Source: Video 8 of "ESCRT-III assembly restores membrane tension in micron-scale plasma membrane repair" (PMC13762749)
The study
The authors wound the epidermis (hyp7, a large multinucleated syncytium) of living young adult worms with a laser, needle or ultrasound, and study what the ESCRT-III protein VPS-32 (the worm CHMP4B) does there.

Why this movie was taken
It is the unwounded reference for photobleaching (FRAP) tests of VPS-32 turnover at small and large wounds. The worm is immobilised and carries single-copy VPS-32::GFP under its own promoter (green) and the plasma membrane marker myr::mKate2, expressed in the epidermis (shown magenta; the caption says red). Panels: myr::mKate2 top left, VPS-32::GFP top right, merge bottom left, clock in the black bottom-right quarter. A region was bleached, then imaged every 10 s for about 20 min by spinning-disk confocal. The first frame has no clock and is probably pre-bleach; the last reads 00:19:50. The caption calls this time after wounding, but there is no wound, so it is probably time from bleaching. The position of the bleached region is not stated. Scale bar 10 µm.

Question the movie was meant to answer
Without a wound, does the fluorescence of VPS-32::GFP and of the membrane marker return after bleaching, and if so how fast and how completely?

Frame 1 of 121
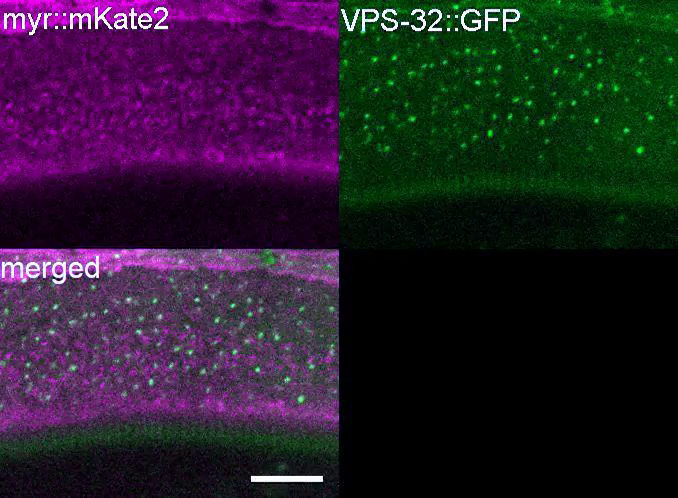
The epidermis is at rest, with its plasma membrane intact and VPS-32 spread between a diffuse pool and scores of small, scattered puncta. This tissue, hyp7, is one large syncytium under the cuticle, so proteins can move through it without crossing cell borders. In other cells, ESCRT-III subunits such as VPS-32 wait as soluble monomers, polymerise on membranes to bud or cut them, and are pulled apart for reuse by the ATPase VPS4. The puncta are therefore probably endosomes sorting cargo into internal vesicles; they are on average slightly richer in myr::mKate2 than the membrane around them, and nowhere does VPS-32 gather into the large patch or ring a wound might provoke.

The myristoyl anchor holds mKate2 on the inner membrane leaflet. Its fine mottling probably includes meisosomes, stacked folds of the apical membrane that attach the lateral epidermis to the cuticle and that other membrane-anchored probes also mark (PMC10010689). mKate2 is brightest in a band along one side, perhaps the seam or a thicker strip of epidermis. The faint GFP-channel line outside the mKate2 edge may be cuticle autofluorescence.

Bleaching will test supply: mKate2 should return by diffusing within the membrane, whereas VPS-32 puncta can recover by subunit exchange with the cytosol or by arrival of unbleached endosomes. No bleached patch is evident, consistent with a pre-bleach baseline.

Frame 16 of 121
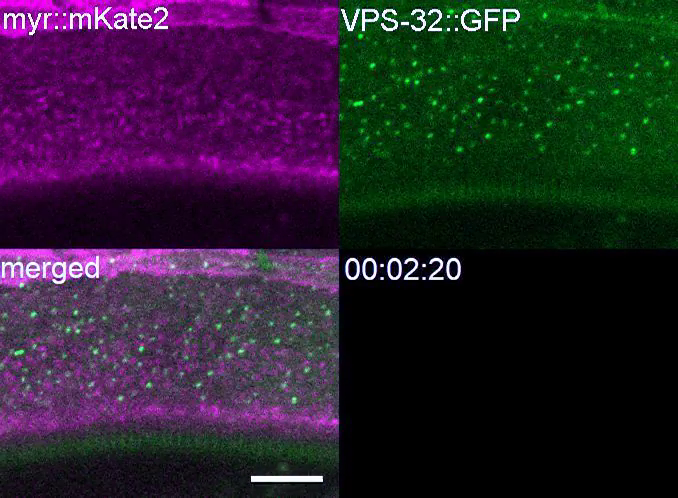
The epidermis refills the bleached area with both markers, mKate2 over a few minutes and diffuse VPS-32 mostly within seconds. At 0:00 a sharp hole about 6 µm wide has lost nearly all its mKate2. The membrane just outside the hole dims over the next 10 s as the centre brightens, which is what exchange by lateral diffusion in a continuous membrane predicts. The hole regains about half its mKate2 by 30 s, 70% by 1 min and 85-90% by now, although reversible mKate2 dark states could contribute.

The diffuse VPS-32 pool falls to roughly half at 0:00, in a blurred depression wider than the membrane hole, as expected if soluble subunits mixed during the bleach. It is back to about four fifths by 10 s and then rises slowly.

VPS-32 puncta vanish from the hole at 0:00. Dim ones reappear from 20-40 s, and by about 2 min the patch holds as many as similar areas nearby, somewhat dimmer on average. Most of the five pre-bleach sites in and at the margin of the hole carry a punctum again, and one inside regains almost its former brightness by 1 min. This favours fresh subunits loading onto endosomes that stayed in place over delivery of new endosomes, but with so few puncta arrival or focus change is not excluded. VPS-32 does not pile up at the patch, so the bleach apparently caused no wound.

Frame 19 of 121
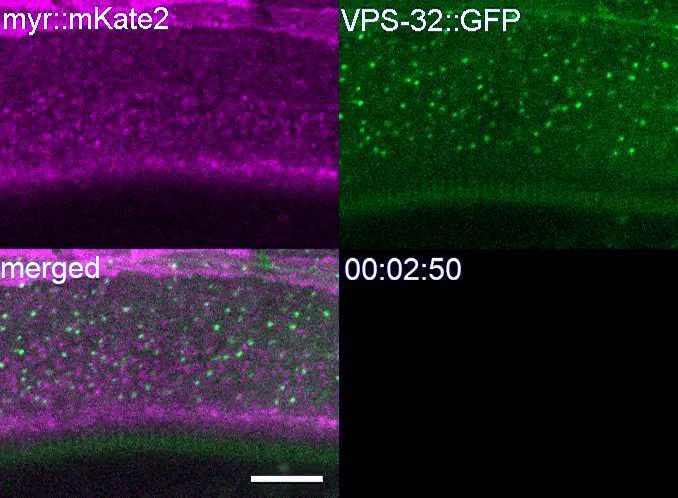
The epidermis changes little over these 30 s. myr::mKate2 stays mottled but continuous across the former hole and stands at about 90% of its pre-bleach level relative to its surroundings, so most of this membrane pool is mobile and the rest is still trickling in.

Many VPS-32 puncta hold nearly the same positions from image to image, including several along the edge of the punctate region, so most of these probable endosomes are almost stationary on this timescale. Others brighten or fade between images, and an elongated punctum becomes compact within 10 s, probably through small movements or focus changes rather than VPS-32 assembling or coming apart.

The bleached patch now carries about as many puncta as equally large areas around it, while the diffuse VPS-32 there is still about a fifth low. Because endosomes move so little, delivery from outside should be slow, and subunit exchange is the likelier route for this early punctum recovery.

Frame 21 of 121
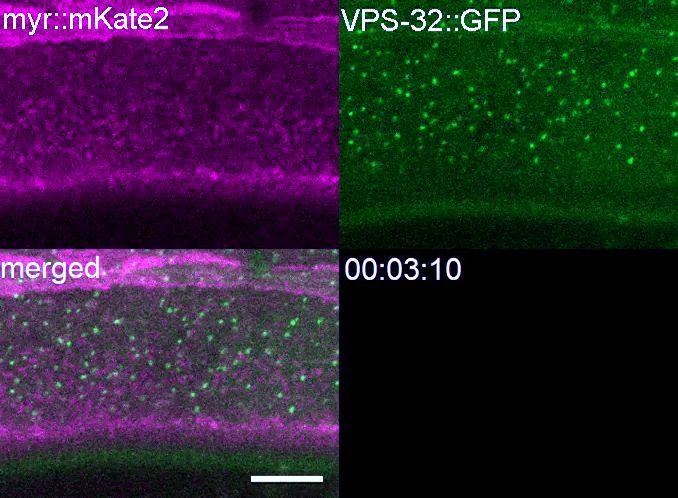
The immobilised worm shifts here, carrying its epidermis along by nearly 2 µm over 20 s. The cuticle line, the myr::mKate2 band beside it and the VPS-32 puncta all move in nearly the same direction, so this is probably residual body-wall muscle activity or a relaxing posture rather than endosome transport. Recognisable groups of puncta largely keep their spacing, which supports the earlier view that most of these probable endosomes are held nearly in place in the cytoplasm. Some puncta brighten or dim, but the tilt and focus change with the movement could explain that.

The membrane stays continuous, with no hole returning, and VPS-32 neither clusters nor forms a ring. The bleached patch moves with the tissue and keeps its recovered puncta, two of them bright. Any measure of recovery has to follow the tissue, because a fixed region would now sample different puncta.

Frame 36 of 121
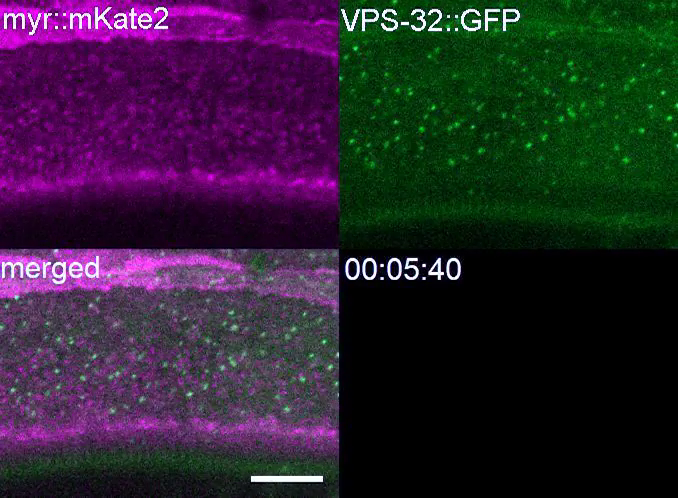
The epidermis stays close to steady state over these two and a half minutes, with VPS-32 still split between diffuse and punctate pools. Several puncta near the edge of the punctate region keep similar positions and spacing, as expected for endosomes that persist for minutes and move little. VPS-32 may still be exchanging on them, since an endosome can outlast its ESCRT-III subunits.

The bleached patch, followed with the tissue, holds as many puncta as its surroundings, and their brightness flickers within the range seen elsewhere. The brightest puncta across the tissue dim by around a tenth without a matching loss of diffuse VPS-32, which points to a small focus change more than to bleaching of GFP by the imaging. Fine cross-striations seen intermittently along the outer GFP-channel line resemble cuticle annuli, supporting its cuticular origin.

The mKate2 mottling rearranges modestly without the hole reopening, and neither marker shows a local wound-like response.

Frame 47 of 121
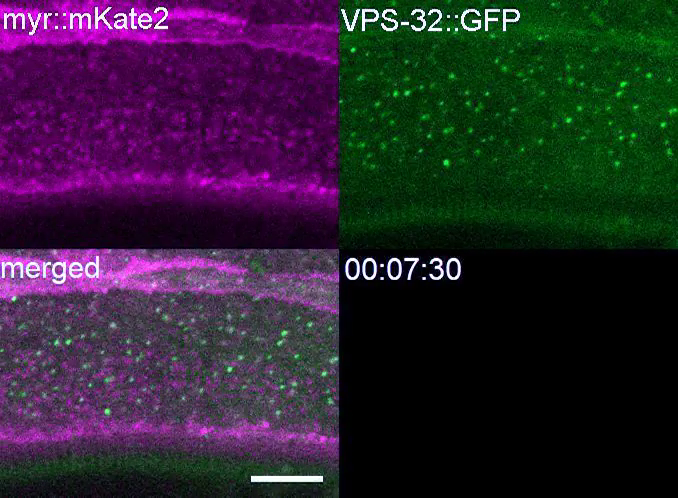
VPS-32 stays on small, separate puncta while the diffuse pool and the mKate2 membrane change little, so the unwounded epidermis appears to remain at steady state. Some puncta brighten late in the interval, which again suggests focus rather than cumulative GFP bleaching, because bleached GFP would not recover so quickly. A punctum at the edge of the punctate region, for example, stays near its place as it nearly doubles in brightness, though VPS-32 loading or a second endosome joining it cannot be excluded.

Within the mKate2-rich band, an elongated VPS-32 signal persists for tens of seconds, then looks more like two spots and fades. It could be a stretched endosome or two neighbours changing position, but fission is not resolved.

The bleached patch has drifted with the tissue about 4 µm from where it was bleached. There, puncta are as many and as bright as in comparable areas, and mKate2 is within a few percent of its starting level relative to its surroundings. Only the diffuse VPS-32 still lags, by about a tenth.

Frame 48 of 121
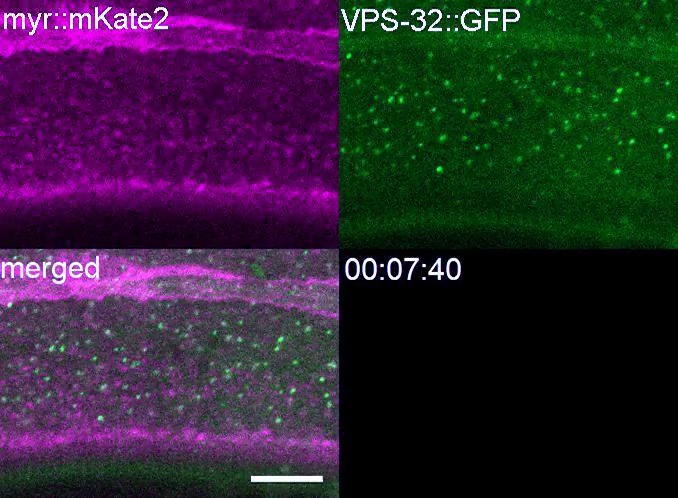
The worm makes another small movement, and the epidermis is carried along with little visible change in its own organisation. The VPS-32 puncta, the inner edge of the thick mKate2 band and a bright spot in the opposite band all shift by roughly 1 µm in nearly the same direction within 10 s. A close pair of puncta and the bright punctum at the edge of the punctate region keep their places relative to their neighbours, so the tissue is moving rather than individual endosomes travelling. Puncta at one end shift further along the body than those at the other, by about 0.9 against 0.3 µm, which suggests slight bending or stretching, probably from residual muscle activity.

The mKate2 mottling looks smeared along the body axis, more likely motion during exposure than membrane remodelling. The bleached patch, now almost 5 µm from where it was bleached, travels with its neighbours and keeps a normal scatter of puncta, and neither marker gathers locally in response to the movement.

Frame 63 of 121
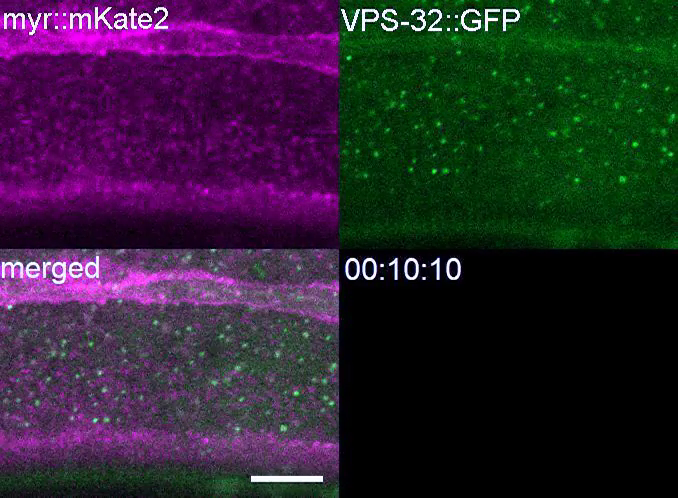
The epidermis stays near steady state from 7:40 to 10:10, with VPS-32 still on separate, slow-moving puncta that are probably endosomes. myr::mKate2 remains continuous with no new hole, so nothing suggests membrane breakage. The lower mKate2 band loses its crisp inner edge, which, with a tissue shift of under 1 µm, suggests a slight tilt or focus change rather than marker loss.

At the edge of the punctate region, one unusually bright VPS-32 punctum gives way at 8:20 to a pair about 1.5 µm apart. One partner is faint around 8:50, and the pair is then clear again through 10:10. An endosome may have divided, or two that lay on top of each other may have moved apart; the earlier rise in brightness at this spot fits the second at least as well.

In the bleached patch, followed with the tissue, puncta are about as numerous as elsewhere and flicker from dim to bright, so no lasting deficit remains. Diffuse VPS-32 there is at a little over 90% of its starting level relative to its surroundings. The membrane marker and endosomal VPS-32 had both recovered within the first few minutes, and this slow rise is the last of the return.

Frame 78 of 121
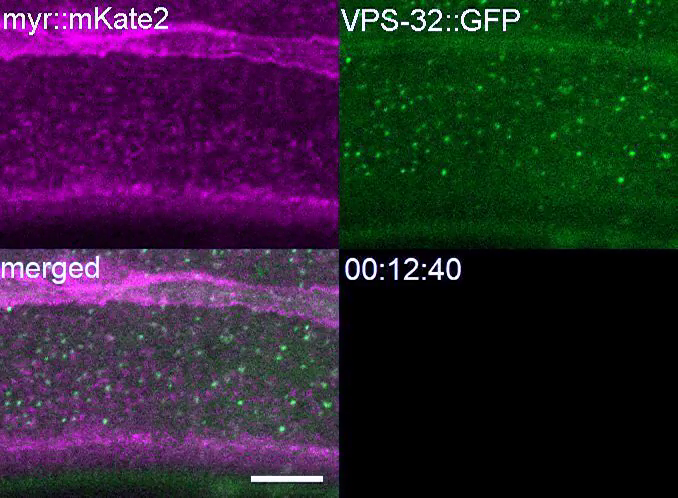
One probable endosome at the edge of the punctate region seems to travel, while the epidermis around it stays at steady state from 10:10 to 12:40. The pair of VPS-32 puncta there is still present at 10:20. At 10:30 one partner is gone, and an equally bright punctum lies about 3.4 µm further along the body, close to a fainter one already there. It changes place again by 11:10 and then settles about 6 µm from the partner that stayed. A rapid run along a microtubule could do this, but with 10 s between images a different endosome brightening as the first one faded is not excluded. Either way the partners behave independently, which neither proves nor rules out an earlier division.

The lower mKate2 band regains a sharper inner edge, supporting the earlier view that its blurring came from focus rather than marker loss. Mottling in the sheet now includes short curved lines, perhaps membrane folds or tubules, but these vary between images.

The bleached patch holds as many VPS-32 puncta as comparable areas, some of them bright. Neither marker accumulates locally as it might at a wound.

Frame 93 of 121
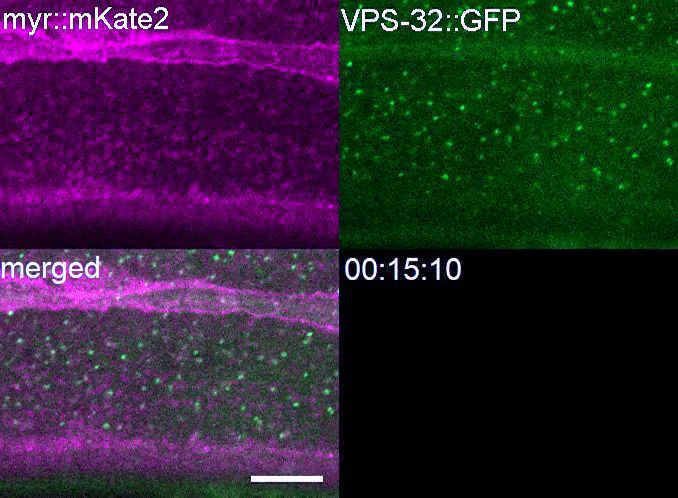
The epidermis holds its steady state from 12:40 to 15:10, and the bleached patch, followed with the tissue, remains indistinguishable from its surroundings in VPS-32 puncta and nearly so in diffuse VPS-32. Individual puncta there brighten and fade from image to image, as they do everywhere in the sheet. The tissue has also shifted by under 1 µm, and a slight roll could bring other endosomes into focus. The lower mKate2 band again softens along its inner edge while the upper one stays crisp, consistent with such a tilt.

Single puncta at the edge of the punctate region persist in place relative to the tissue, including the one that settled about 6 µm from its neighbour, though both dim for a time. These probable endosomes therefore outlast the interval. The upper mKate2 band shows paired membrane outlines around a paler strip, possibly the seam bordering hyp7. The strip is smoother than hyp7, which would fit seam, because meisosomes are absent from seam cells (PMC10010689).

The membrane sheet remains continuous, and neither marker gathers at a wound-like site.

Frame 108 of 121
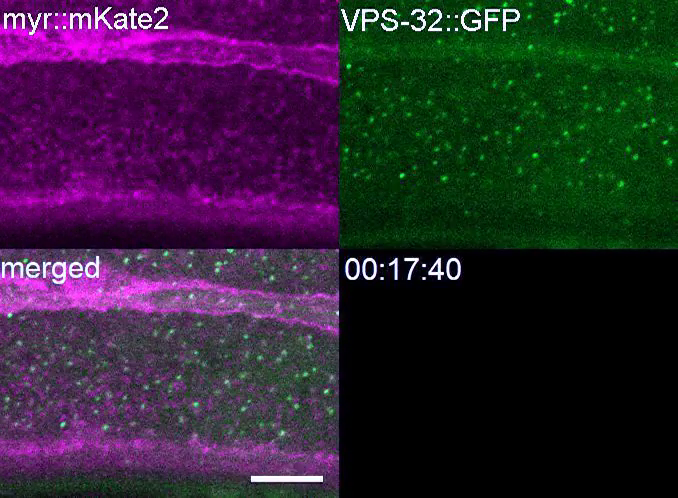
The epidermis keeps its steady state from 15:10 to 17:40, and the bleached patch still matches its surroundings in VPS-32 puncta. Individual puncta come and go there as elsewhere, so the variation reads as flicker, focus and uneven endosome density rather than further recovery.

At the edge of the punctate region, the VPS-32 punctum that settled about 6 µm from its neighbour roughly doubles in brightness between 15:10 and 15:50 and stays bright through 17:40 without leaving its place. Its neighbour fluctuates without a matching sustained rise, so a field-wide focus change does not explain it well. Loading of more VPS-32 is possible, as is a local move into focus.

Inside the paler strip between the paired mKate2 outlines, some puncta look whitish in the merge, clearest around 17:10. They are probably endosomes carrying both markers, but whether they belong to seam or hyp7 is unresolved.

The mKate2 sheet stays continuous, and VPS-32 forms no wound-like patch or ring.

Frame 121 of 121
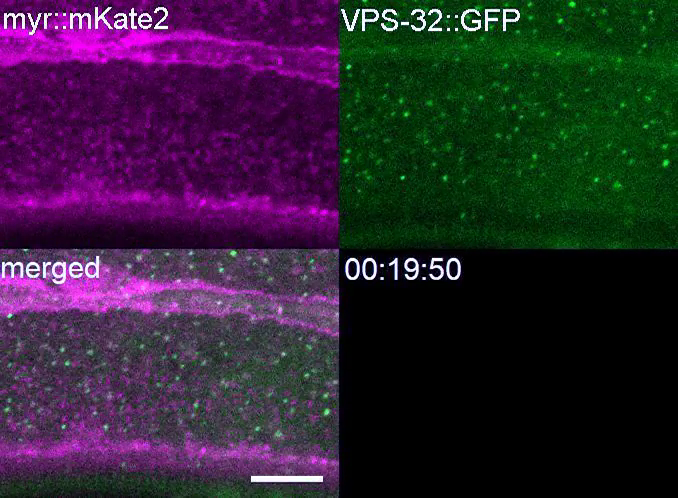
The unwounded epidermis ends the recording at steady state, with a continuous mKate2 membrane and VPS-32 on separate, nearly stationary puncta. The two puncta about 6 µm apart at the edge of the punctate region both keep their places to 19:50, as expected for endosomes that last for minutes. Pale puncta also remain visible between the paired membrane outlines.

Puncta in the bleached patch come and go, and few are visible in the last image, but averaged over this interval they are about as many and as bright as in comparable areas. The brightest puncta across the sheet are dimmer than at the start while the diffuse pool is not, so slow focus change is a better explanation than GFP bleaching by the imaging.

Across the movie, then, membrane-anchored mKate2 refills half its hole in about 30 s and nearly all of it within 5 min, probably by lateral diffusion. Diffuse VPS-32 regains most of its loss within 10 s and the rest over about 10 min. Endosomal VPS-32 returns within 1-3 min, largely at sites that carried puncta before bleaching, so subunit exchange is the likelier route. Without a wound, VPS-32 never forms a local patch or ring.

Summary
The epidermis stays intact throughout, maintaining a continuous plasma membrane and two VPS-32 pools: diffuse, and on small puncta that are probably endosomes. In other cells, soluble ESCRT-III subunits polymerise on membranes and VPS4 recycles them. At 0:00 the bleach leaves a sharp hole about 6 µm wide with almost no myr::mKate2, no VPS-32 puncta and roughly half the diffuse VPS-32. mKate2 refills as the membrane around the hole briefly dims, which supports lateral diffusion. Diffuse VPS-32 is mostly back by 10 s. Puncta reappear from 20-40 s and match their surroundings by 2-3 min, mostly at sites that had puncta before. From then on the tissue is at steady state, with puncta that flicker but mostly stay in place. Small worm movements around 3:10 and 7:40, plus slow drift, carry the bleached tissue about 6 µm by the end, so a fixed region soon samples unbleached tissue. VPS-32 never forms a wound-like patch or ring.

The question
Yes, both markers return. After following the tissue and comparing with areas nearby, mKate2 recovers to about 30% at 10 s (frame 3), half at 30 s (frame 5), 70% at 1 min, 90% at 3 min and 95% or more after 5 min. Dark-state recovery could add a little. Diffuse VPS-32 falls to about half at 0:00 (frame 2), regains four fifths of its starting level by 10 s, then climbs to 95% or more only over about 10 min. Puncta number in the hole goes from zero to the local norm by about 2 min (frames 14-19), with brightness within the local range by about 3 min. This rests on three to five puncta that flicker in and out of focus, so a punctum half-time cannot be given to better than 1-2 min, and one worm gives no spread.

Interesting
1. VPS-32 comes back mostly where it was: most of five pre-bleach sites in and at the margin of the hole carry a punctum again by 2:30, and unbleached neighbours also stay put. Subunits may turn over within a minute or two on endosomes that last much longer. In yeast, ESCRT-III assemblies on endosomes last 3-45 s and exchange subunits throughout (PMC5665648). Confidence is moderate; bleaching single puncta with an endosome marker would test it.

2. One punctum at the edge of the punctate region appears to jump about 3.4 µm between 10:20 and 10:30, then settles 6 µm from its former partner, which keeps the place where a punctum is seen from about 3:00 to 19:50. Most endosomes may be tethered, with rare runs along microtubules. Confidence is low to moderate; imaging every second with a microtubule marker would tell.

3. VPS-32 puncta are scarce in the mKate2-rich band near the body edge throughout. Epidermis over muscle is very thin and largely devoid of cytoplasm (PMC10010689), which may exclude endosomes, but tissue curvature could put them out of focus. Confidence is low to moderate; z-stacks with a muscle or hemidesmosome marker would tell.

4. Pale puncta lie between the paired membrane outlines, notably around 17:10 and 19:50. If these outlines border seam, VPS-32 endosomes there may carry myr::mKate2, although the marker could instead lie in overlying hyp7 membrane. Confidence is low; seam-junction markers and seam-specific VPS-32 tagging would resolve this.

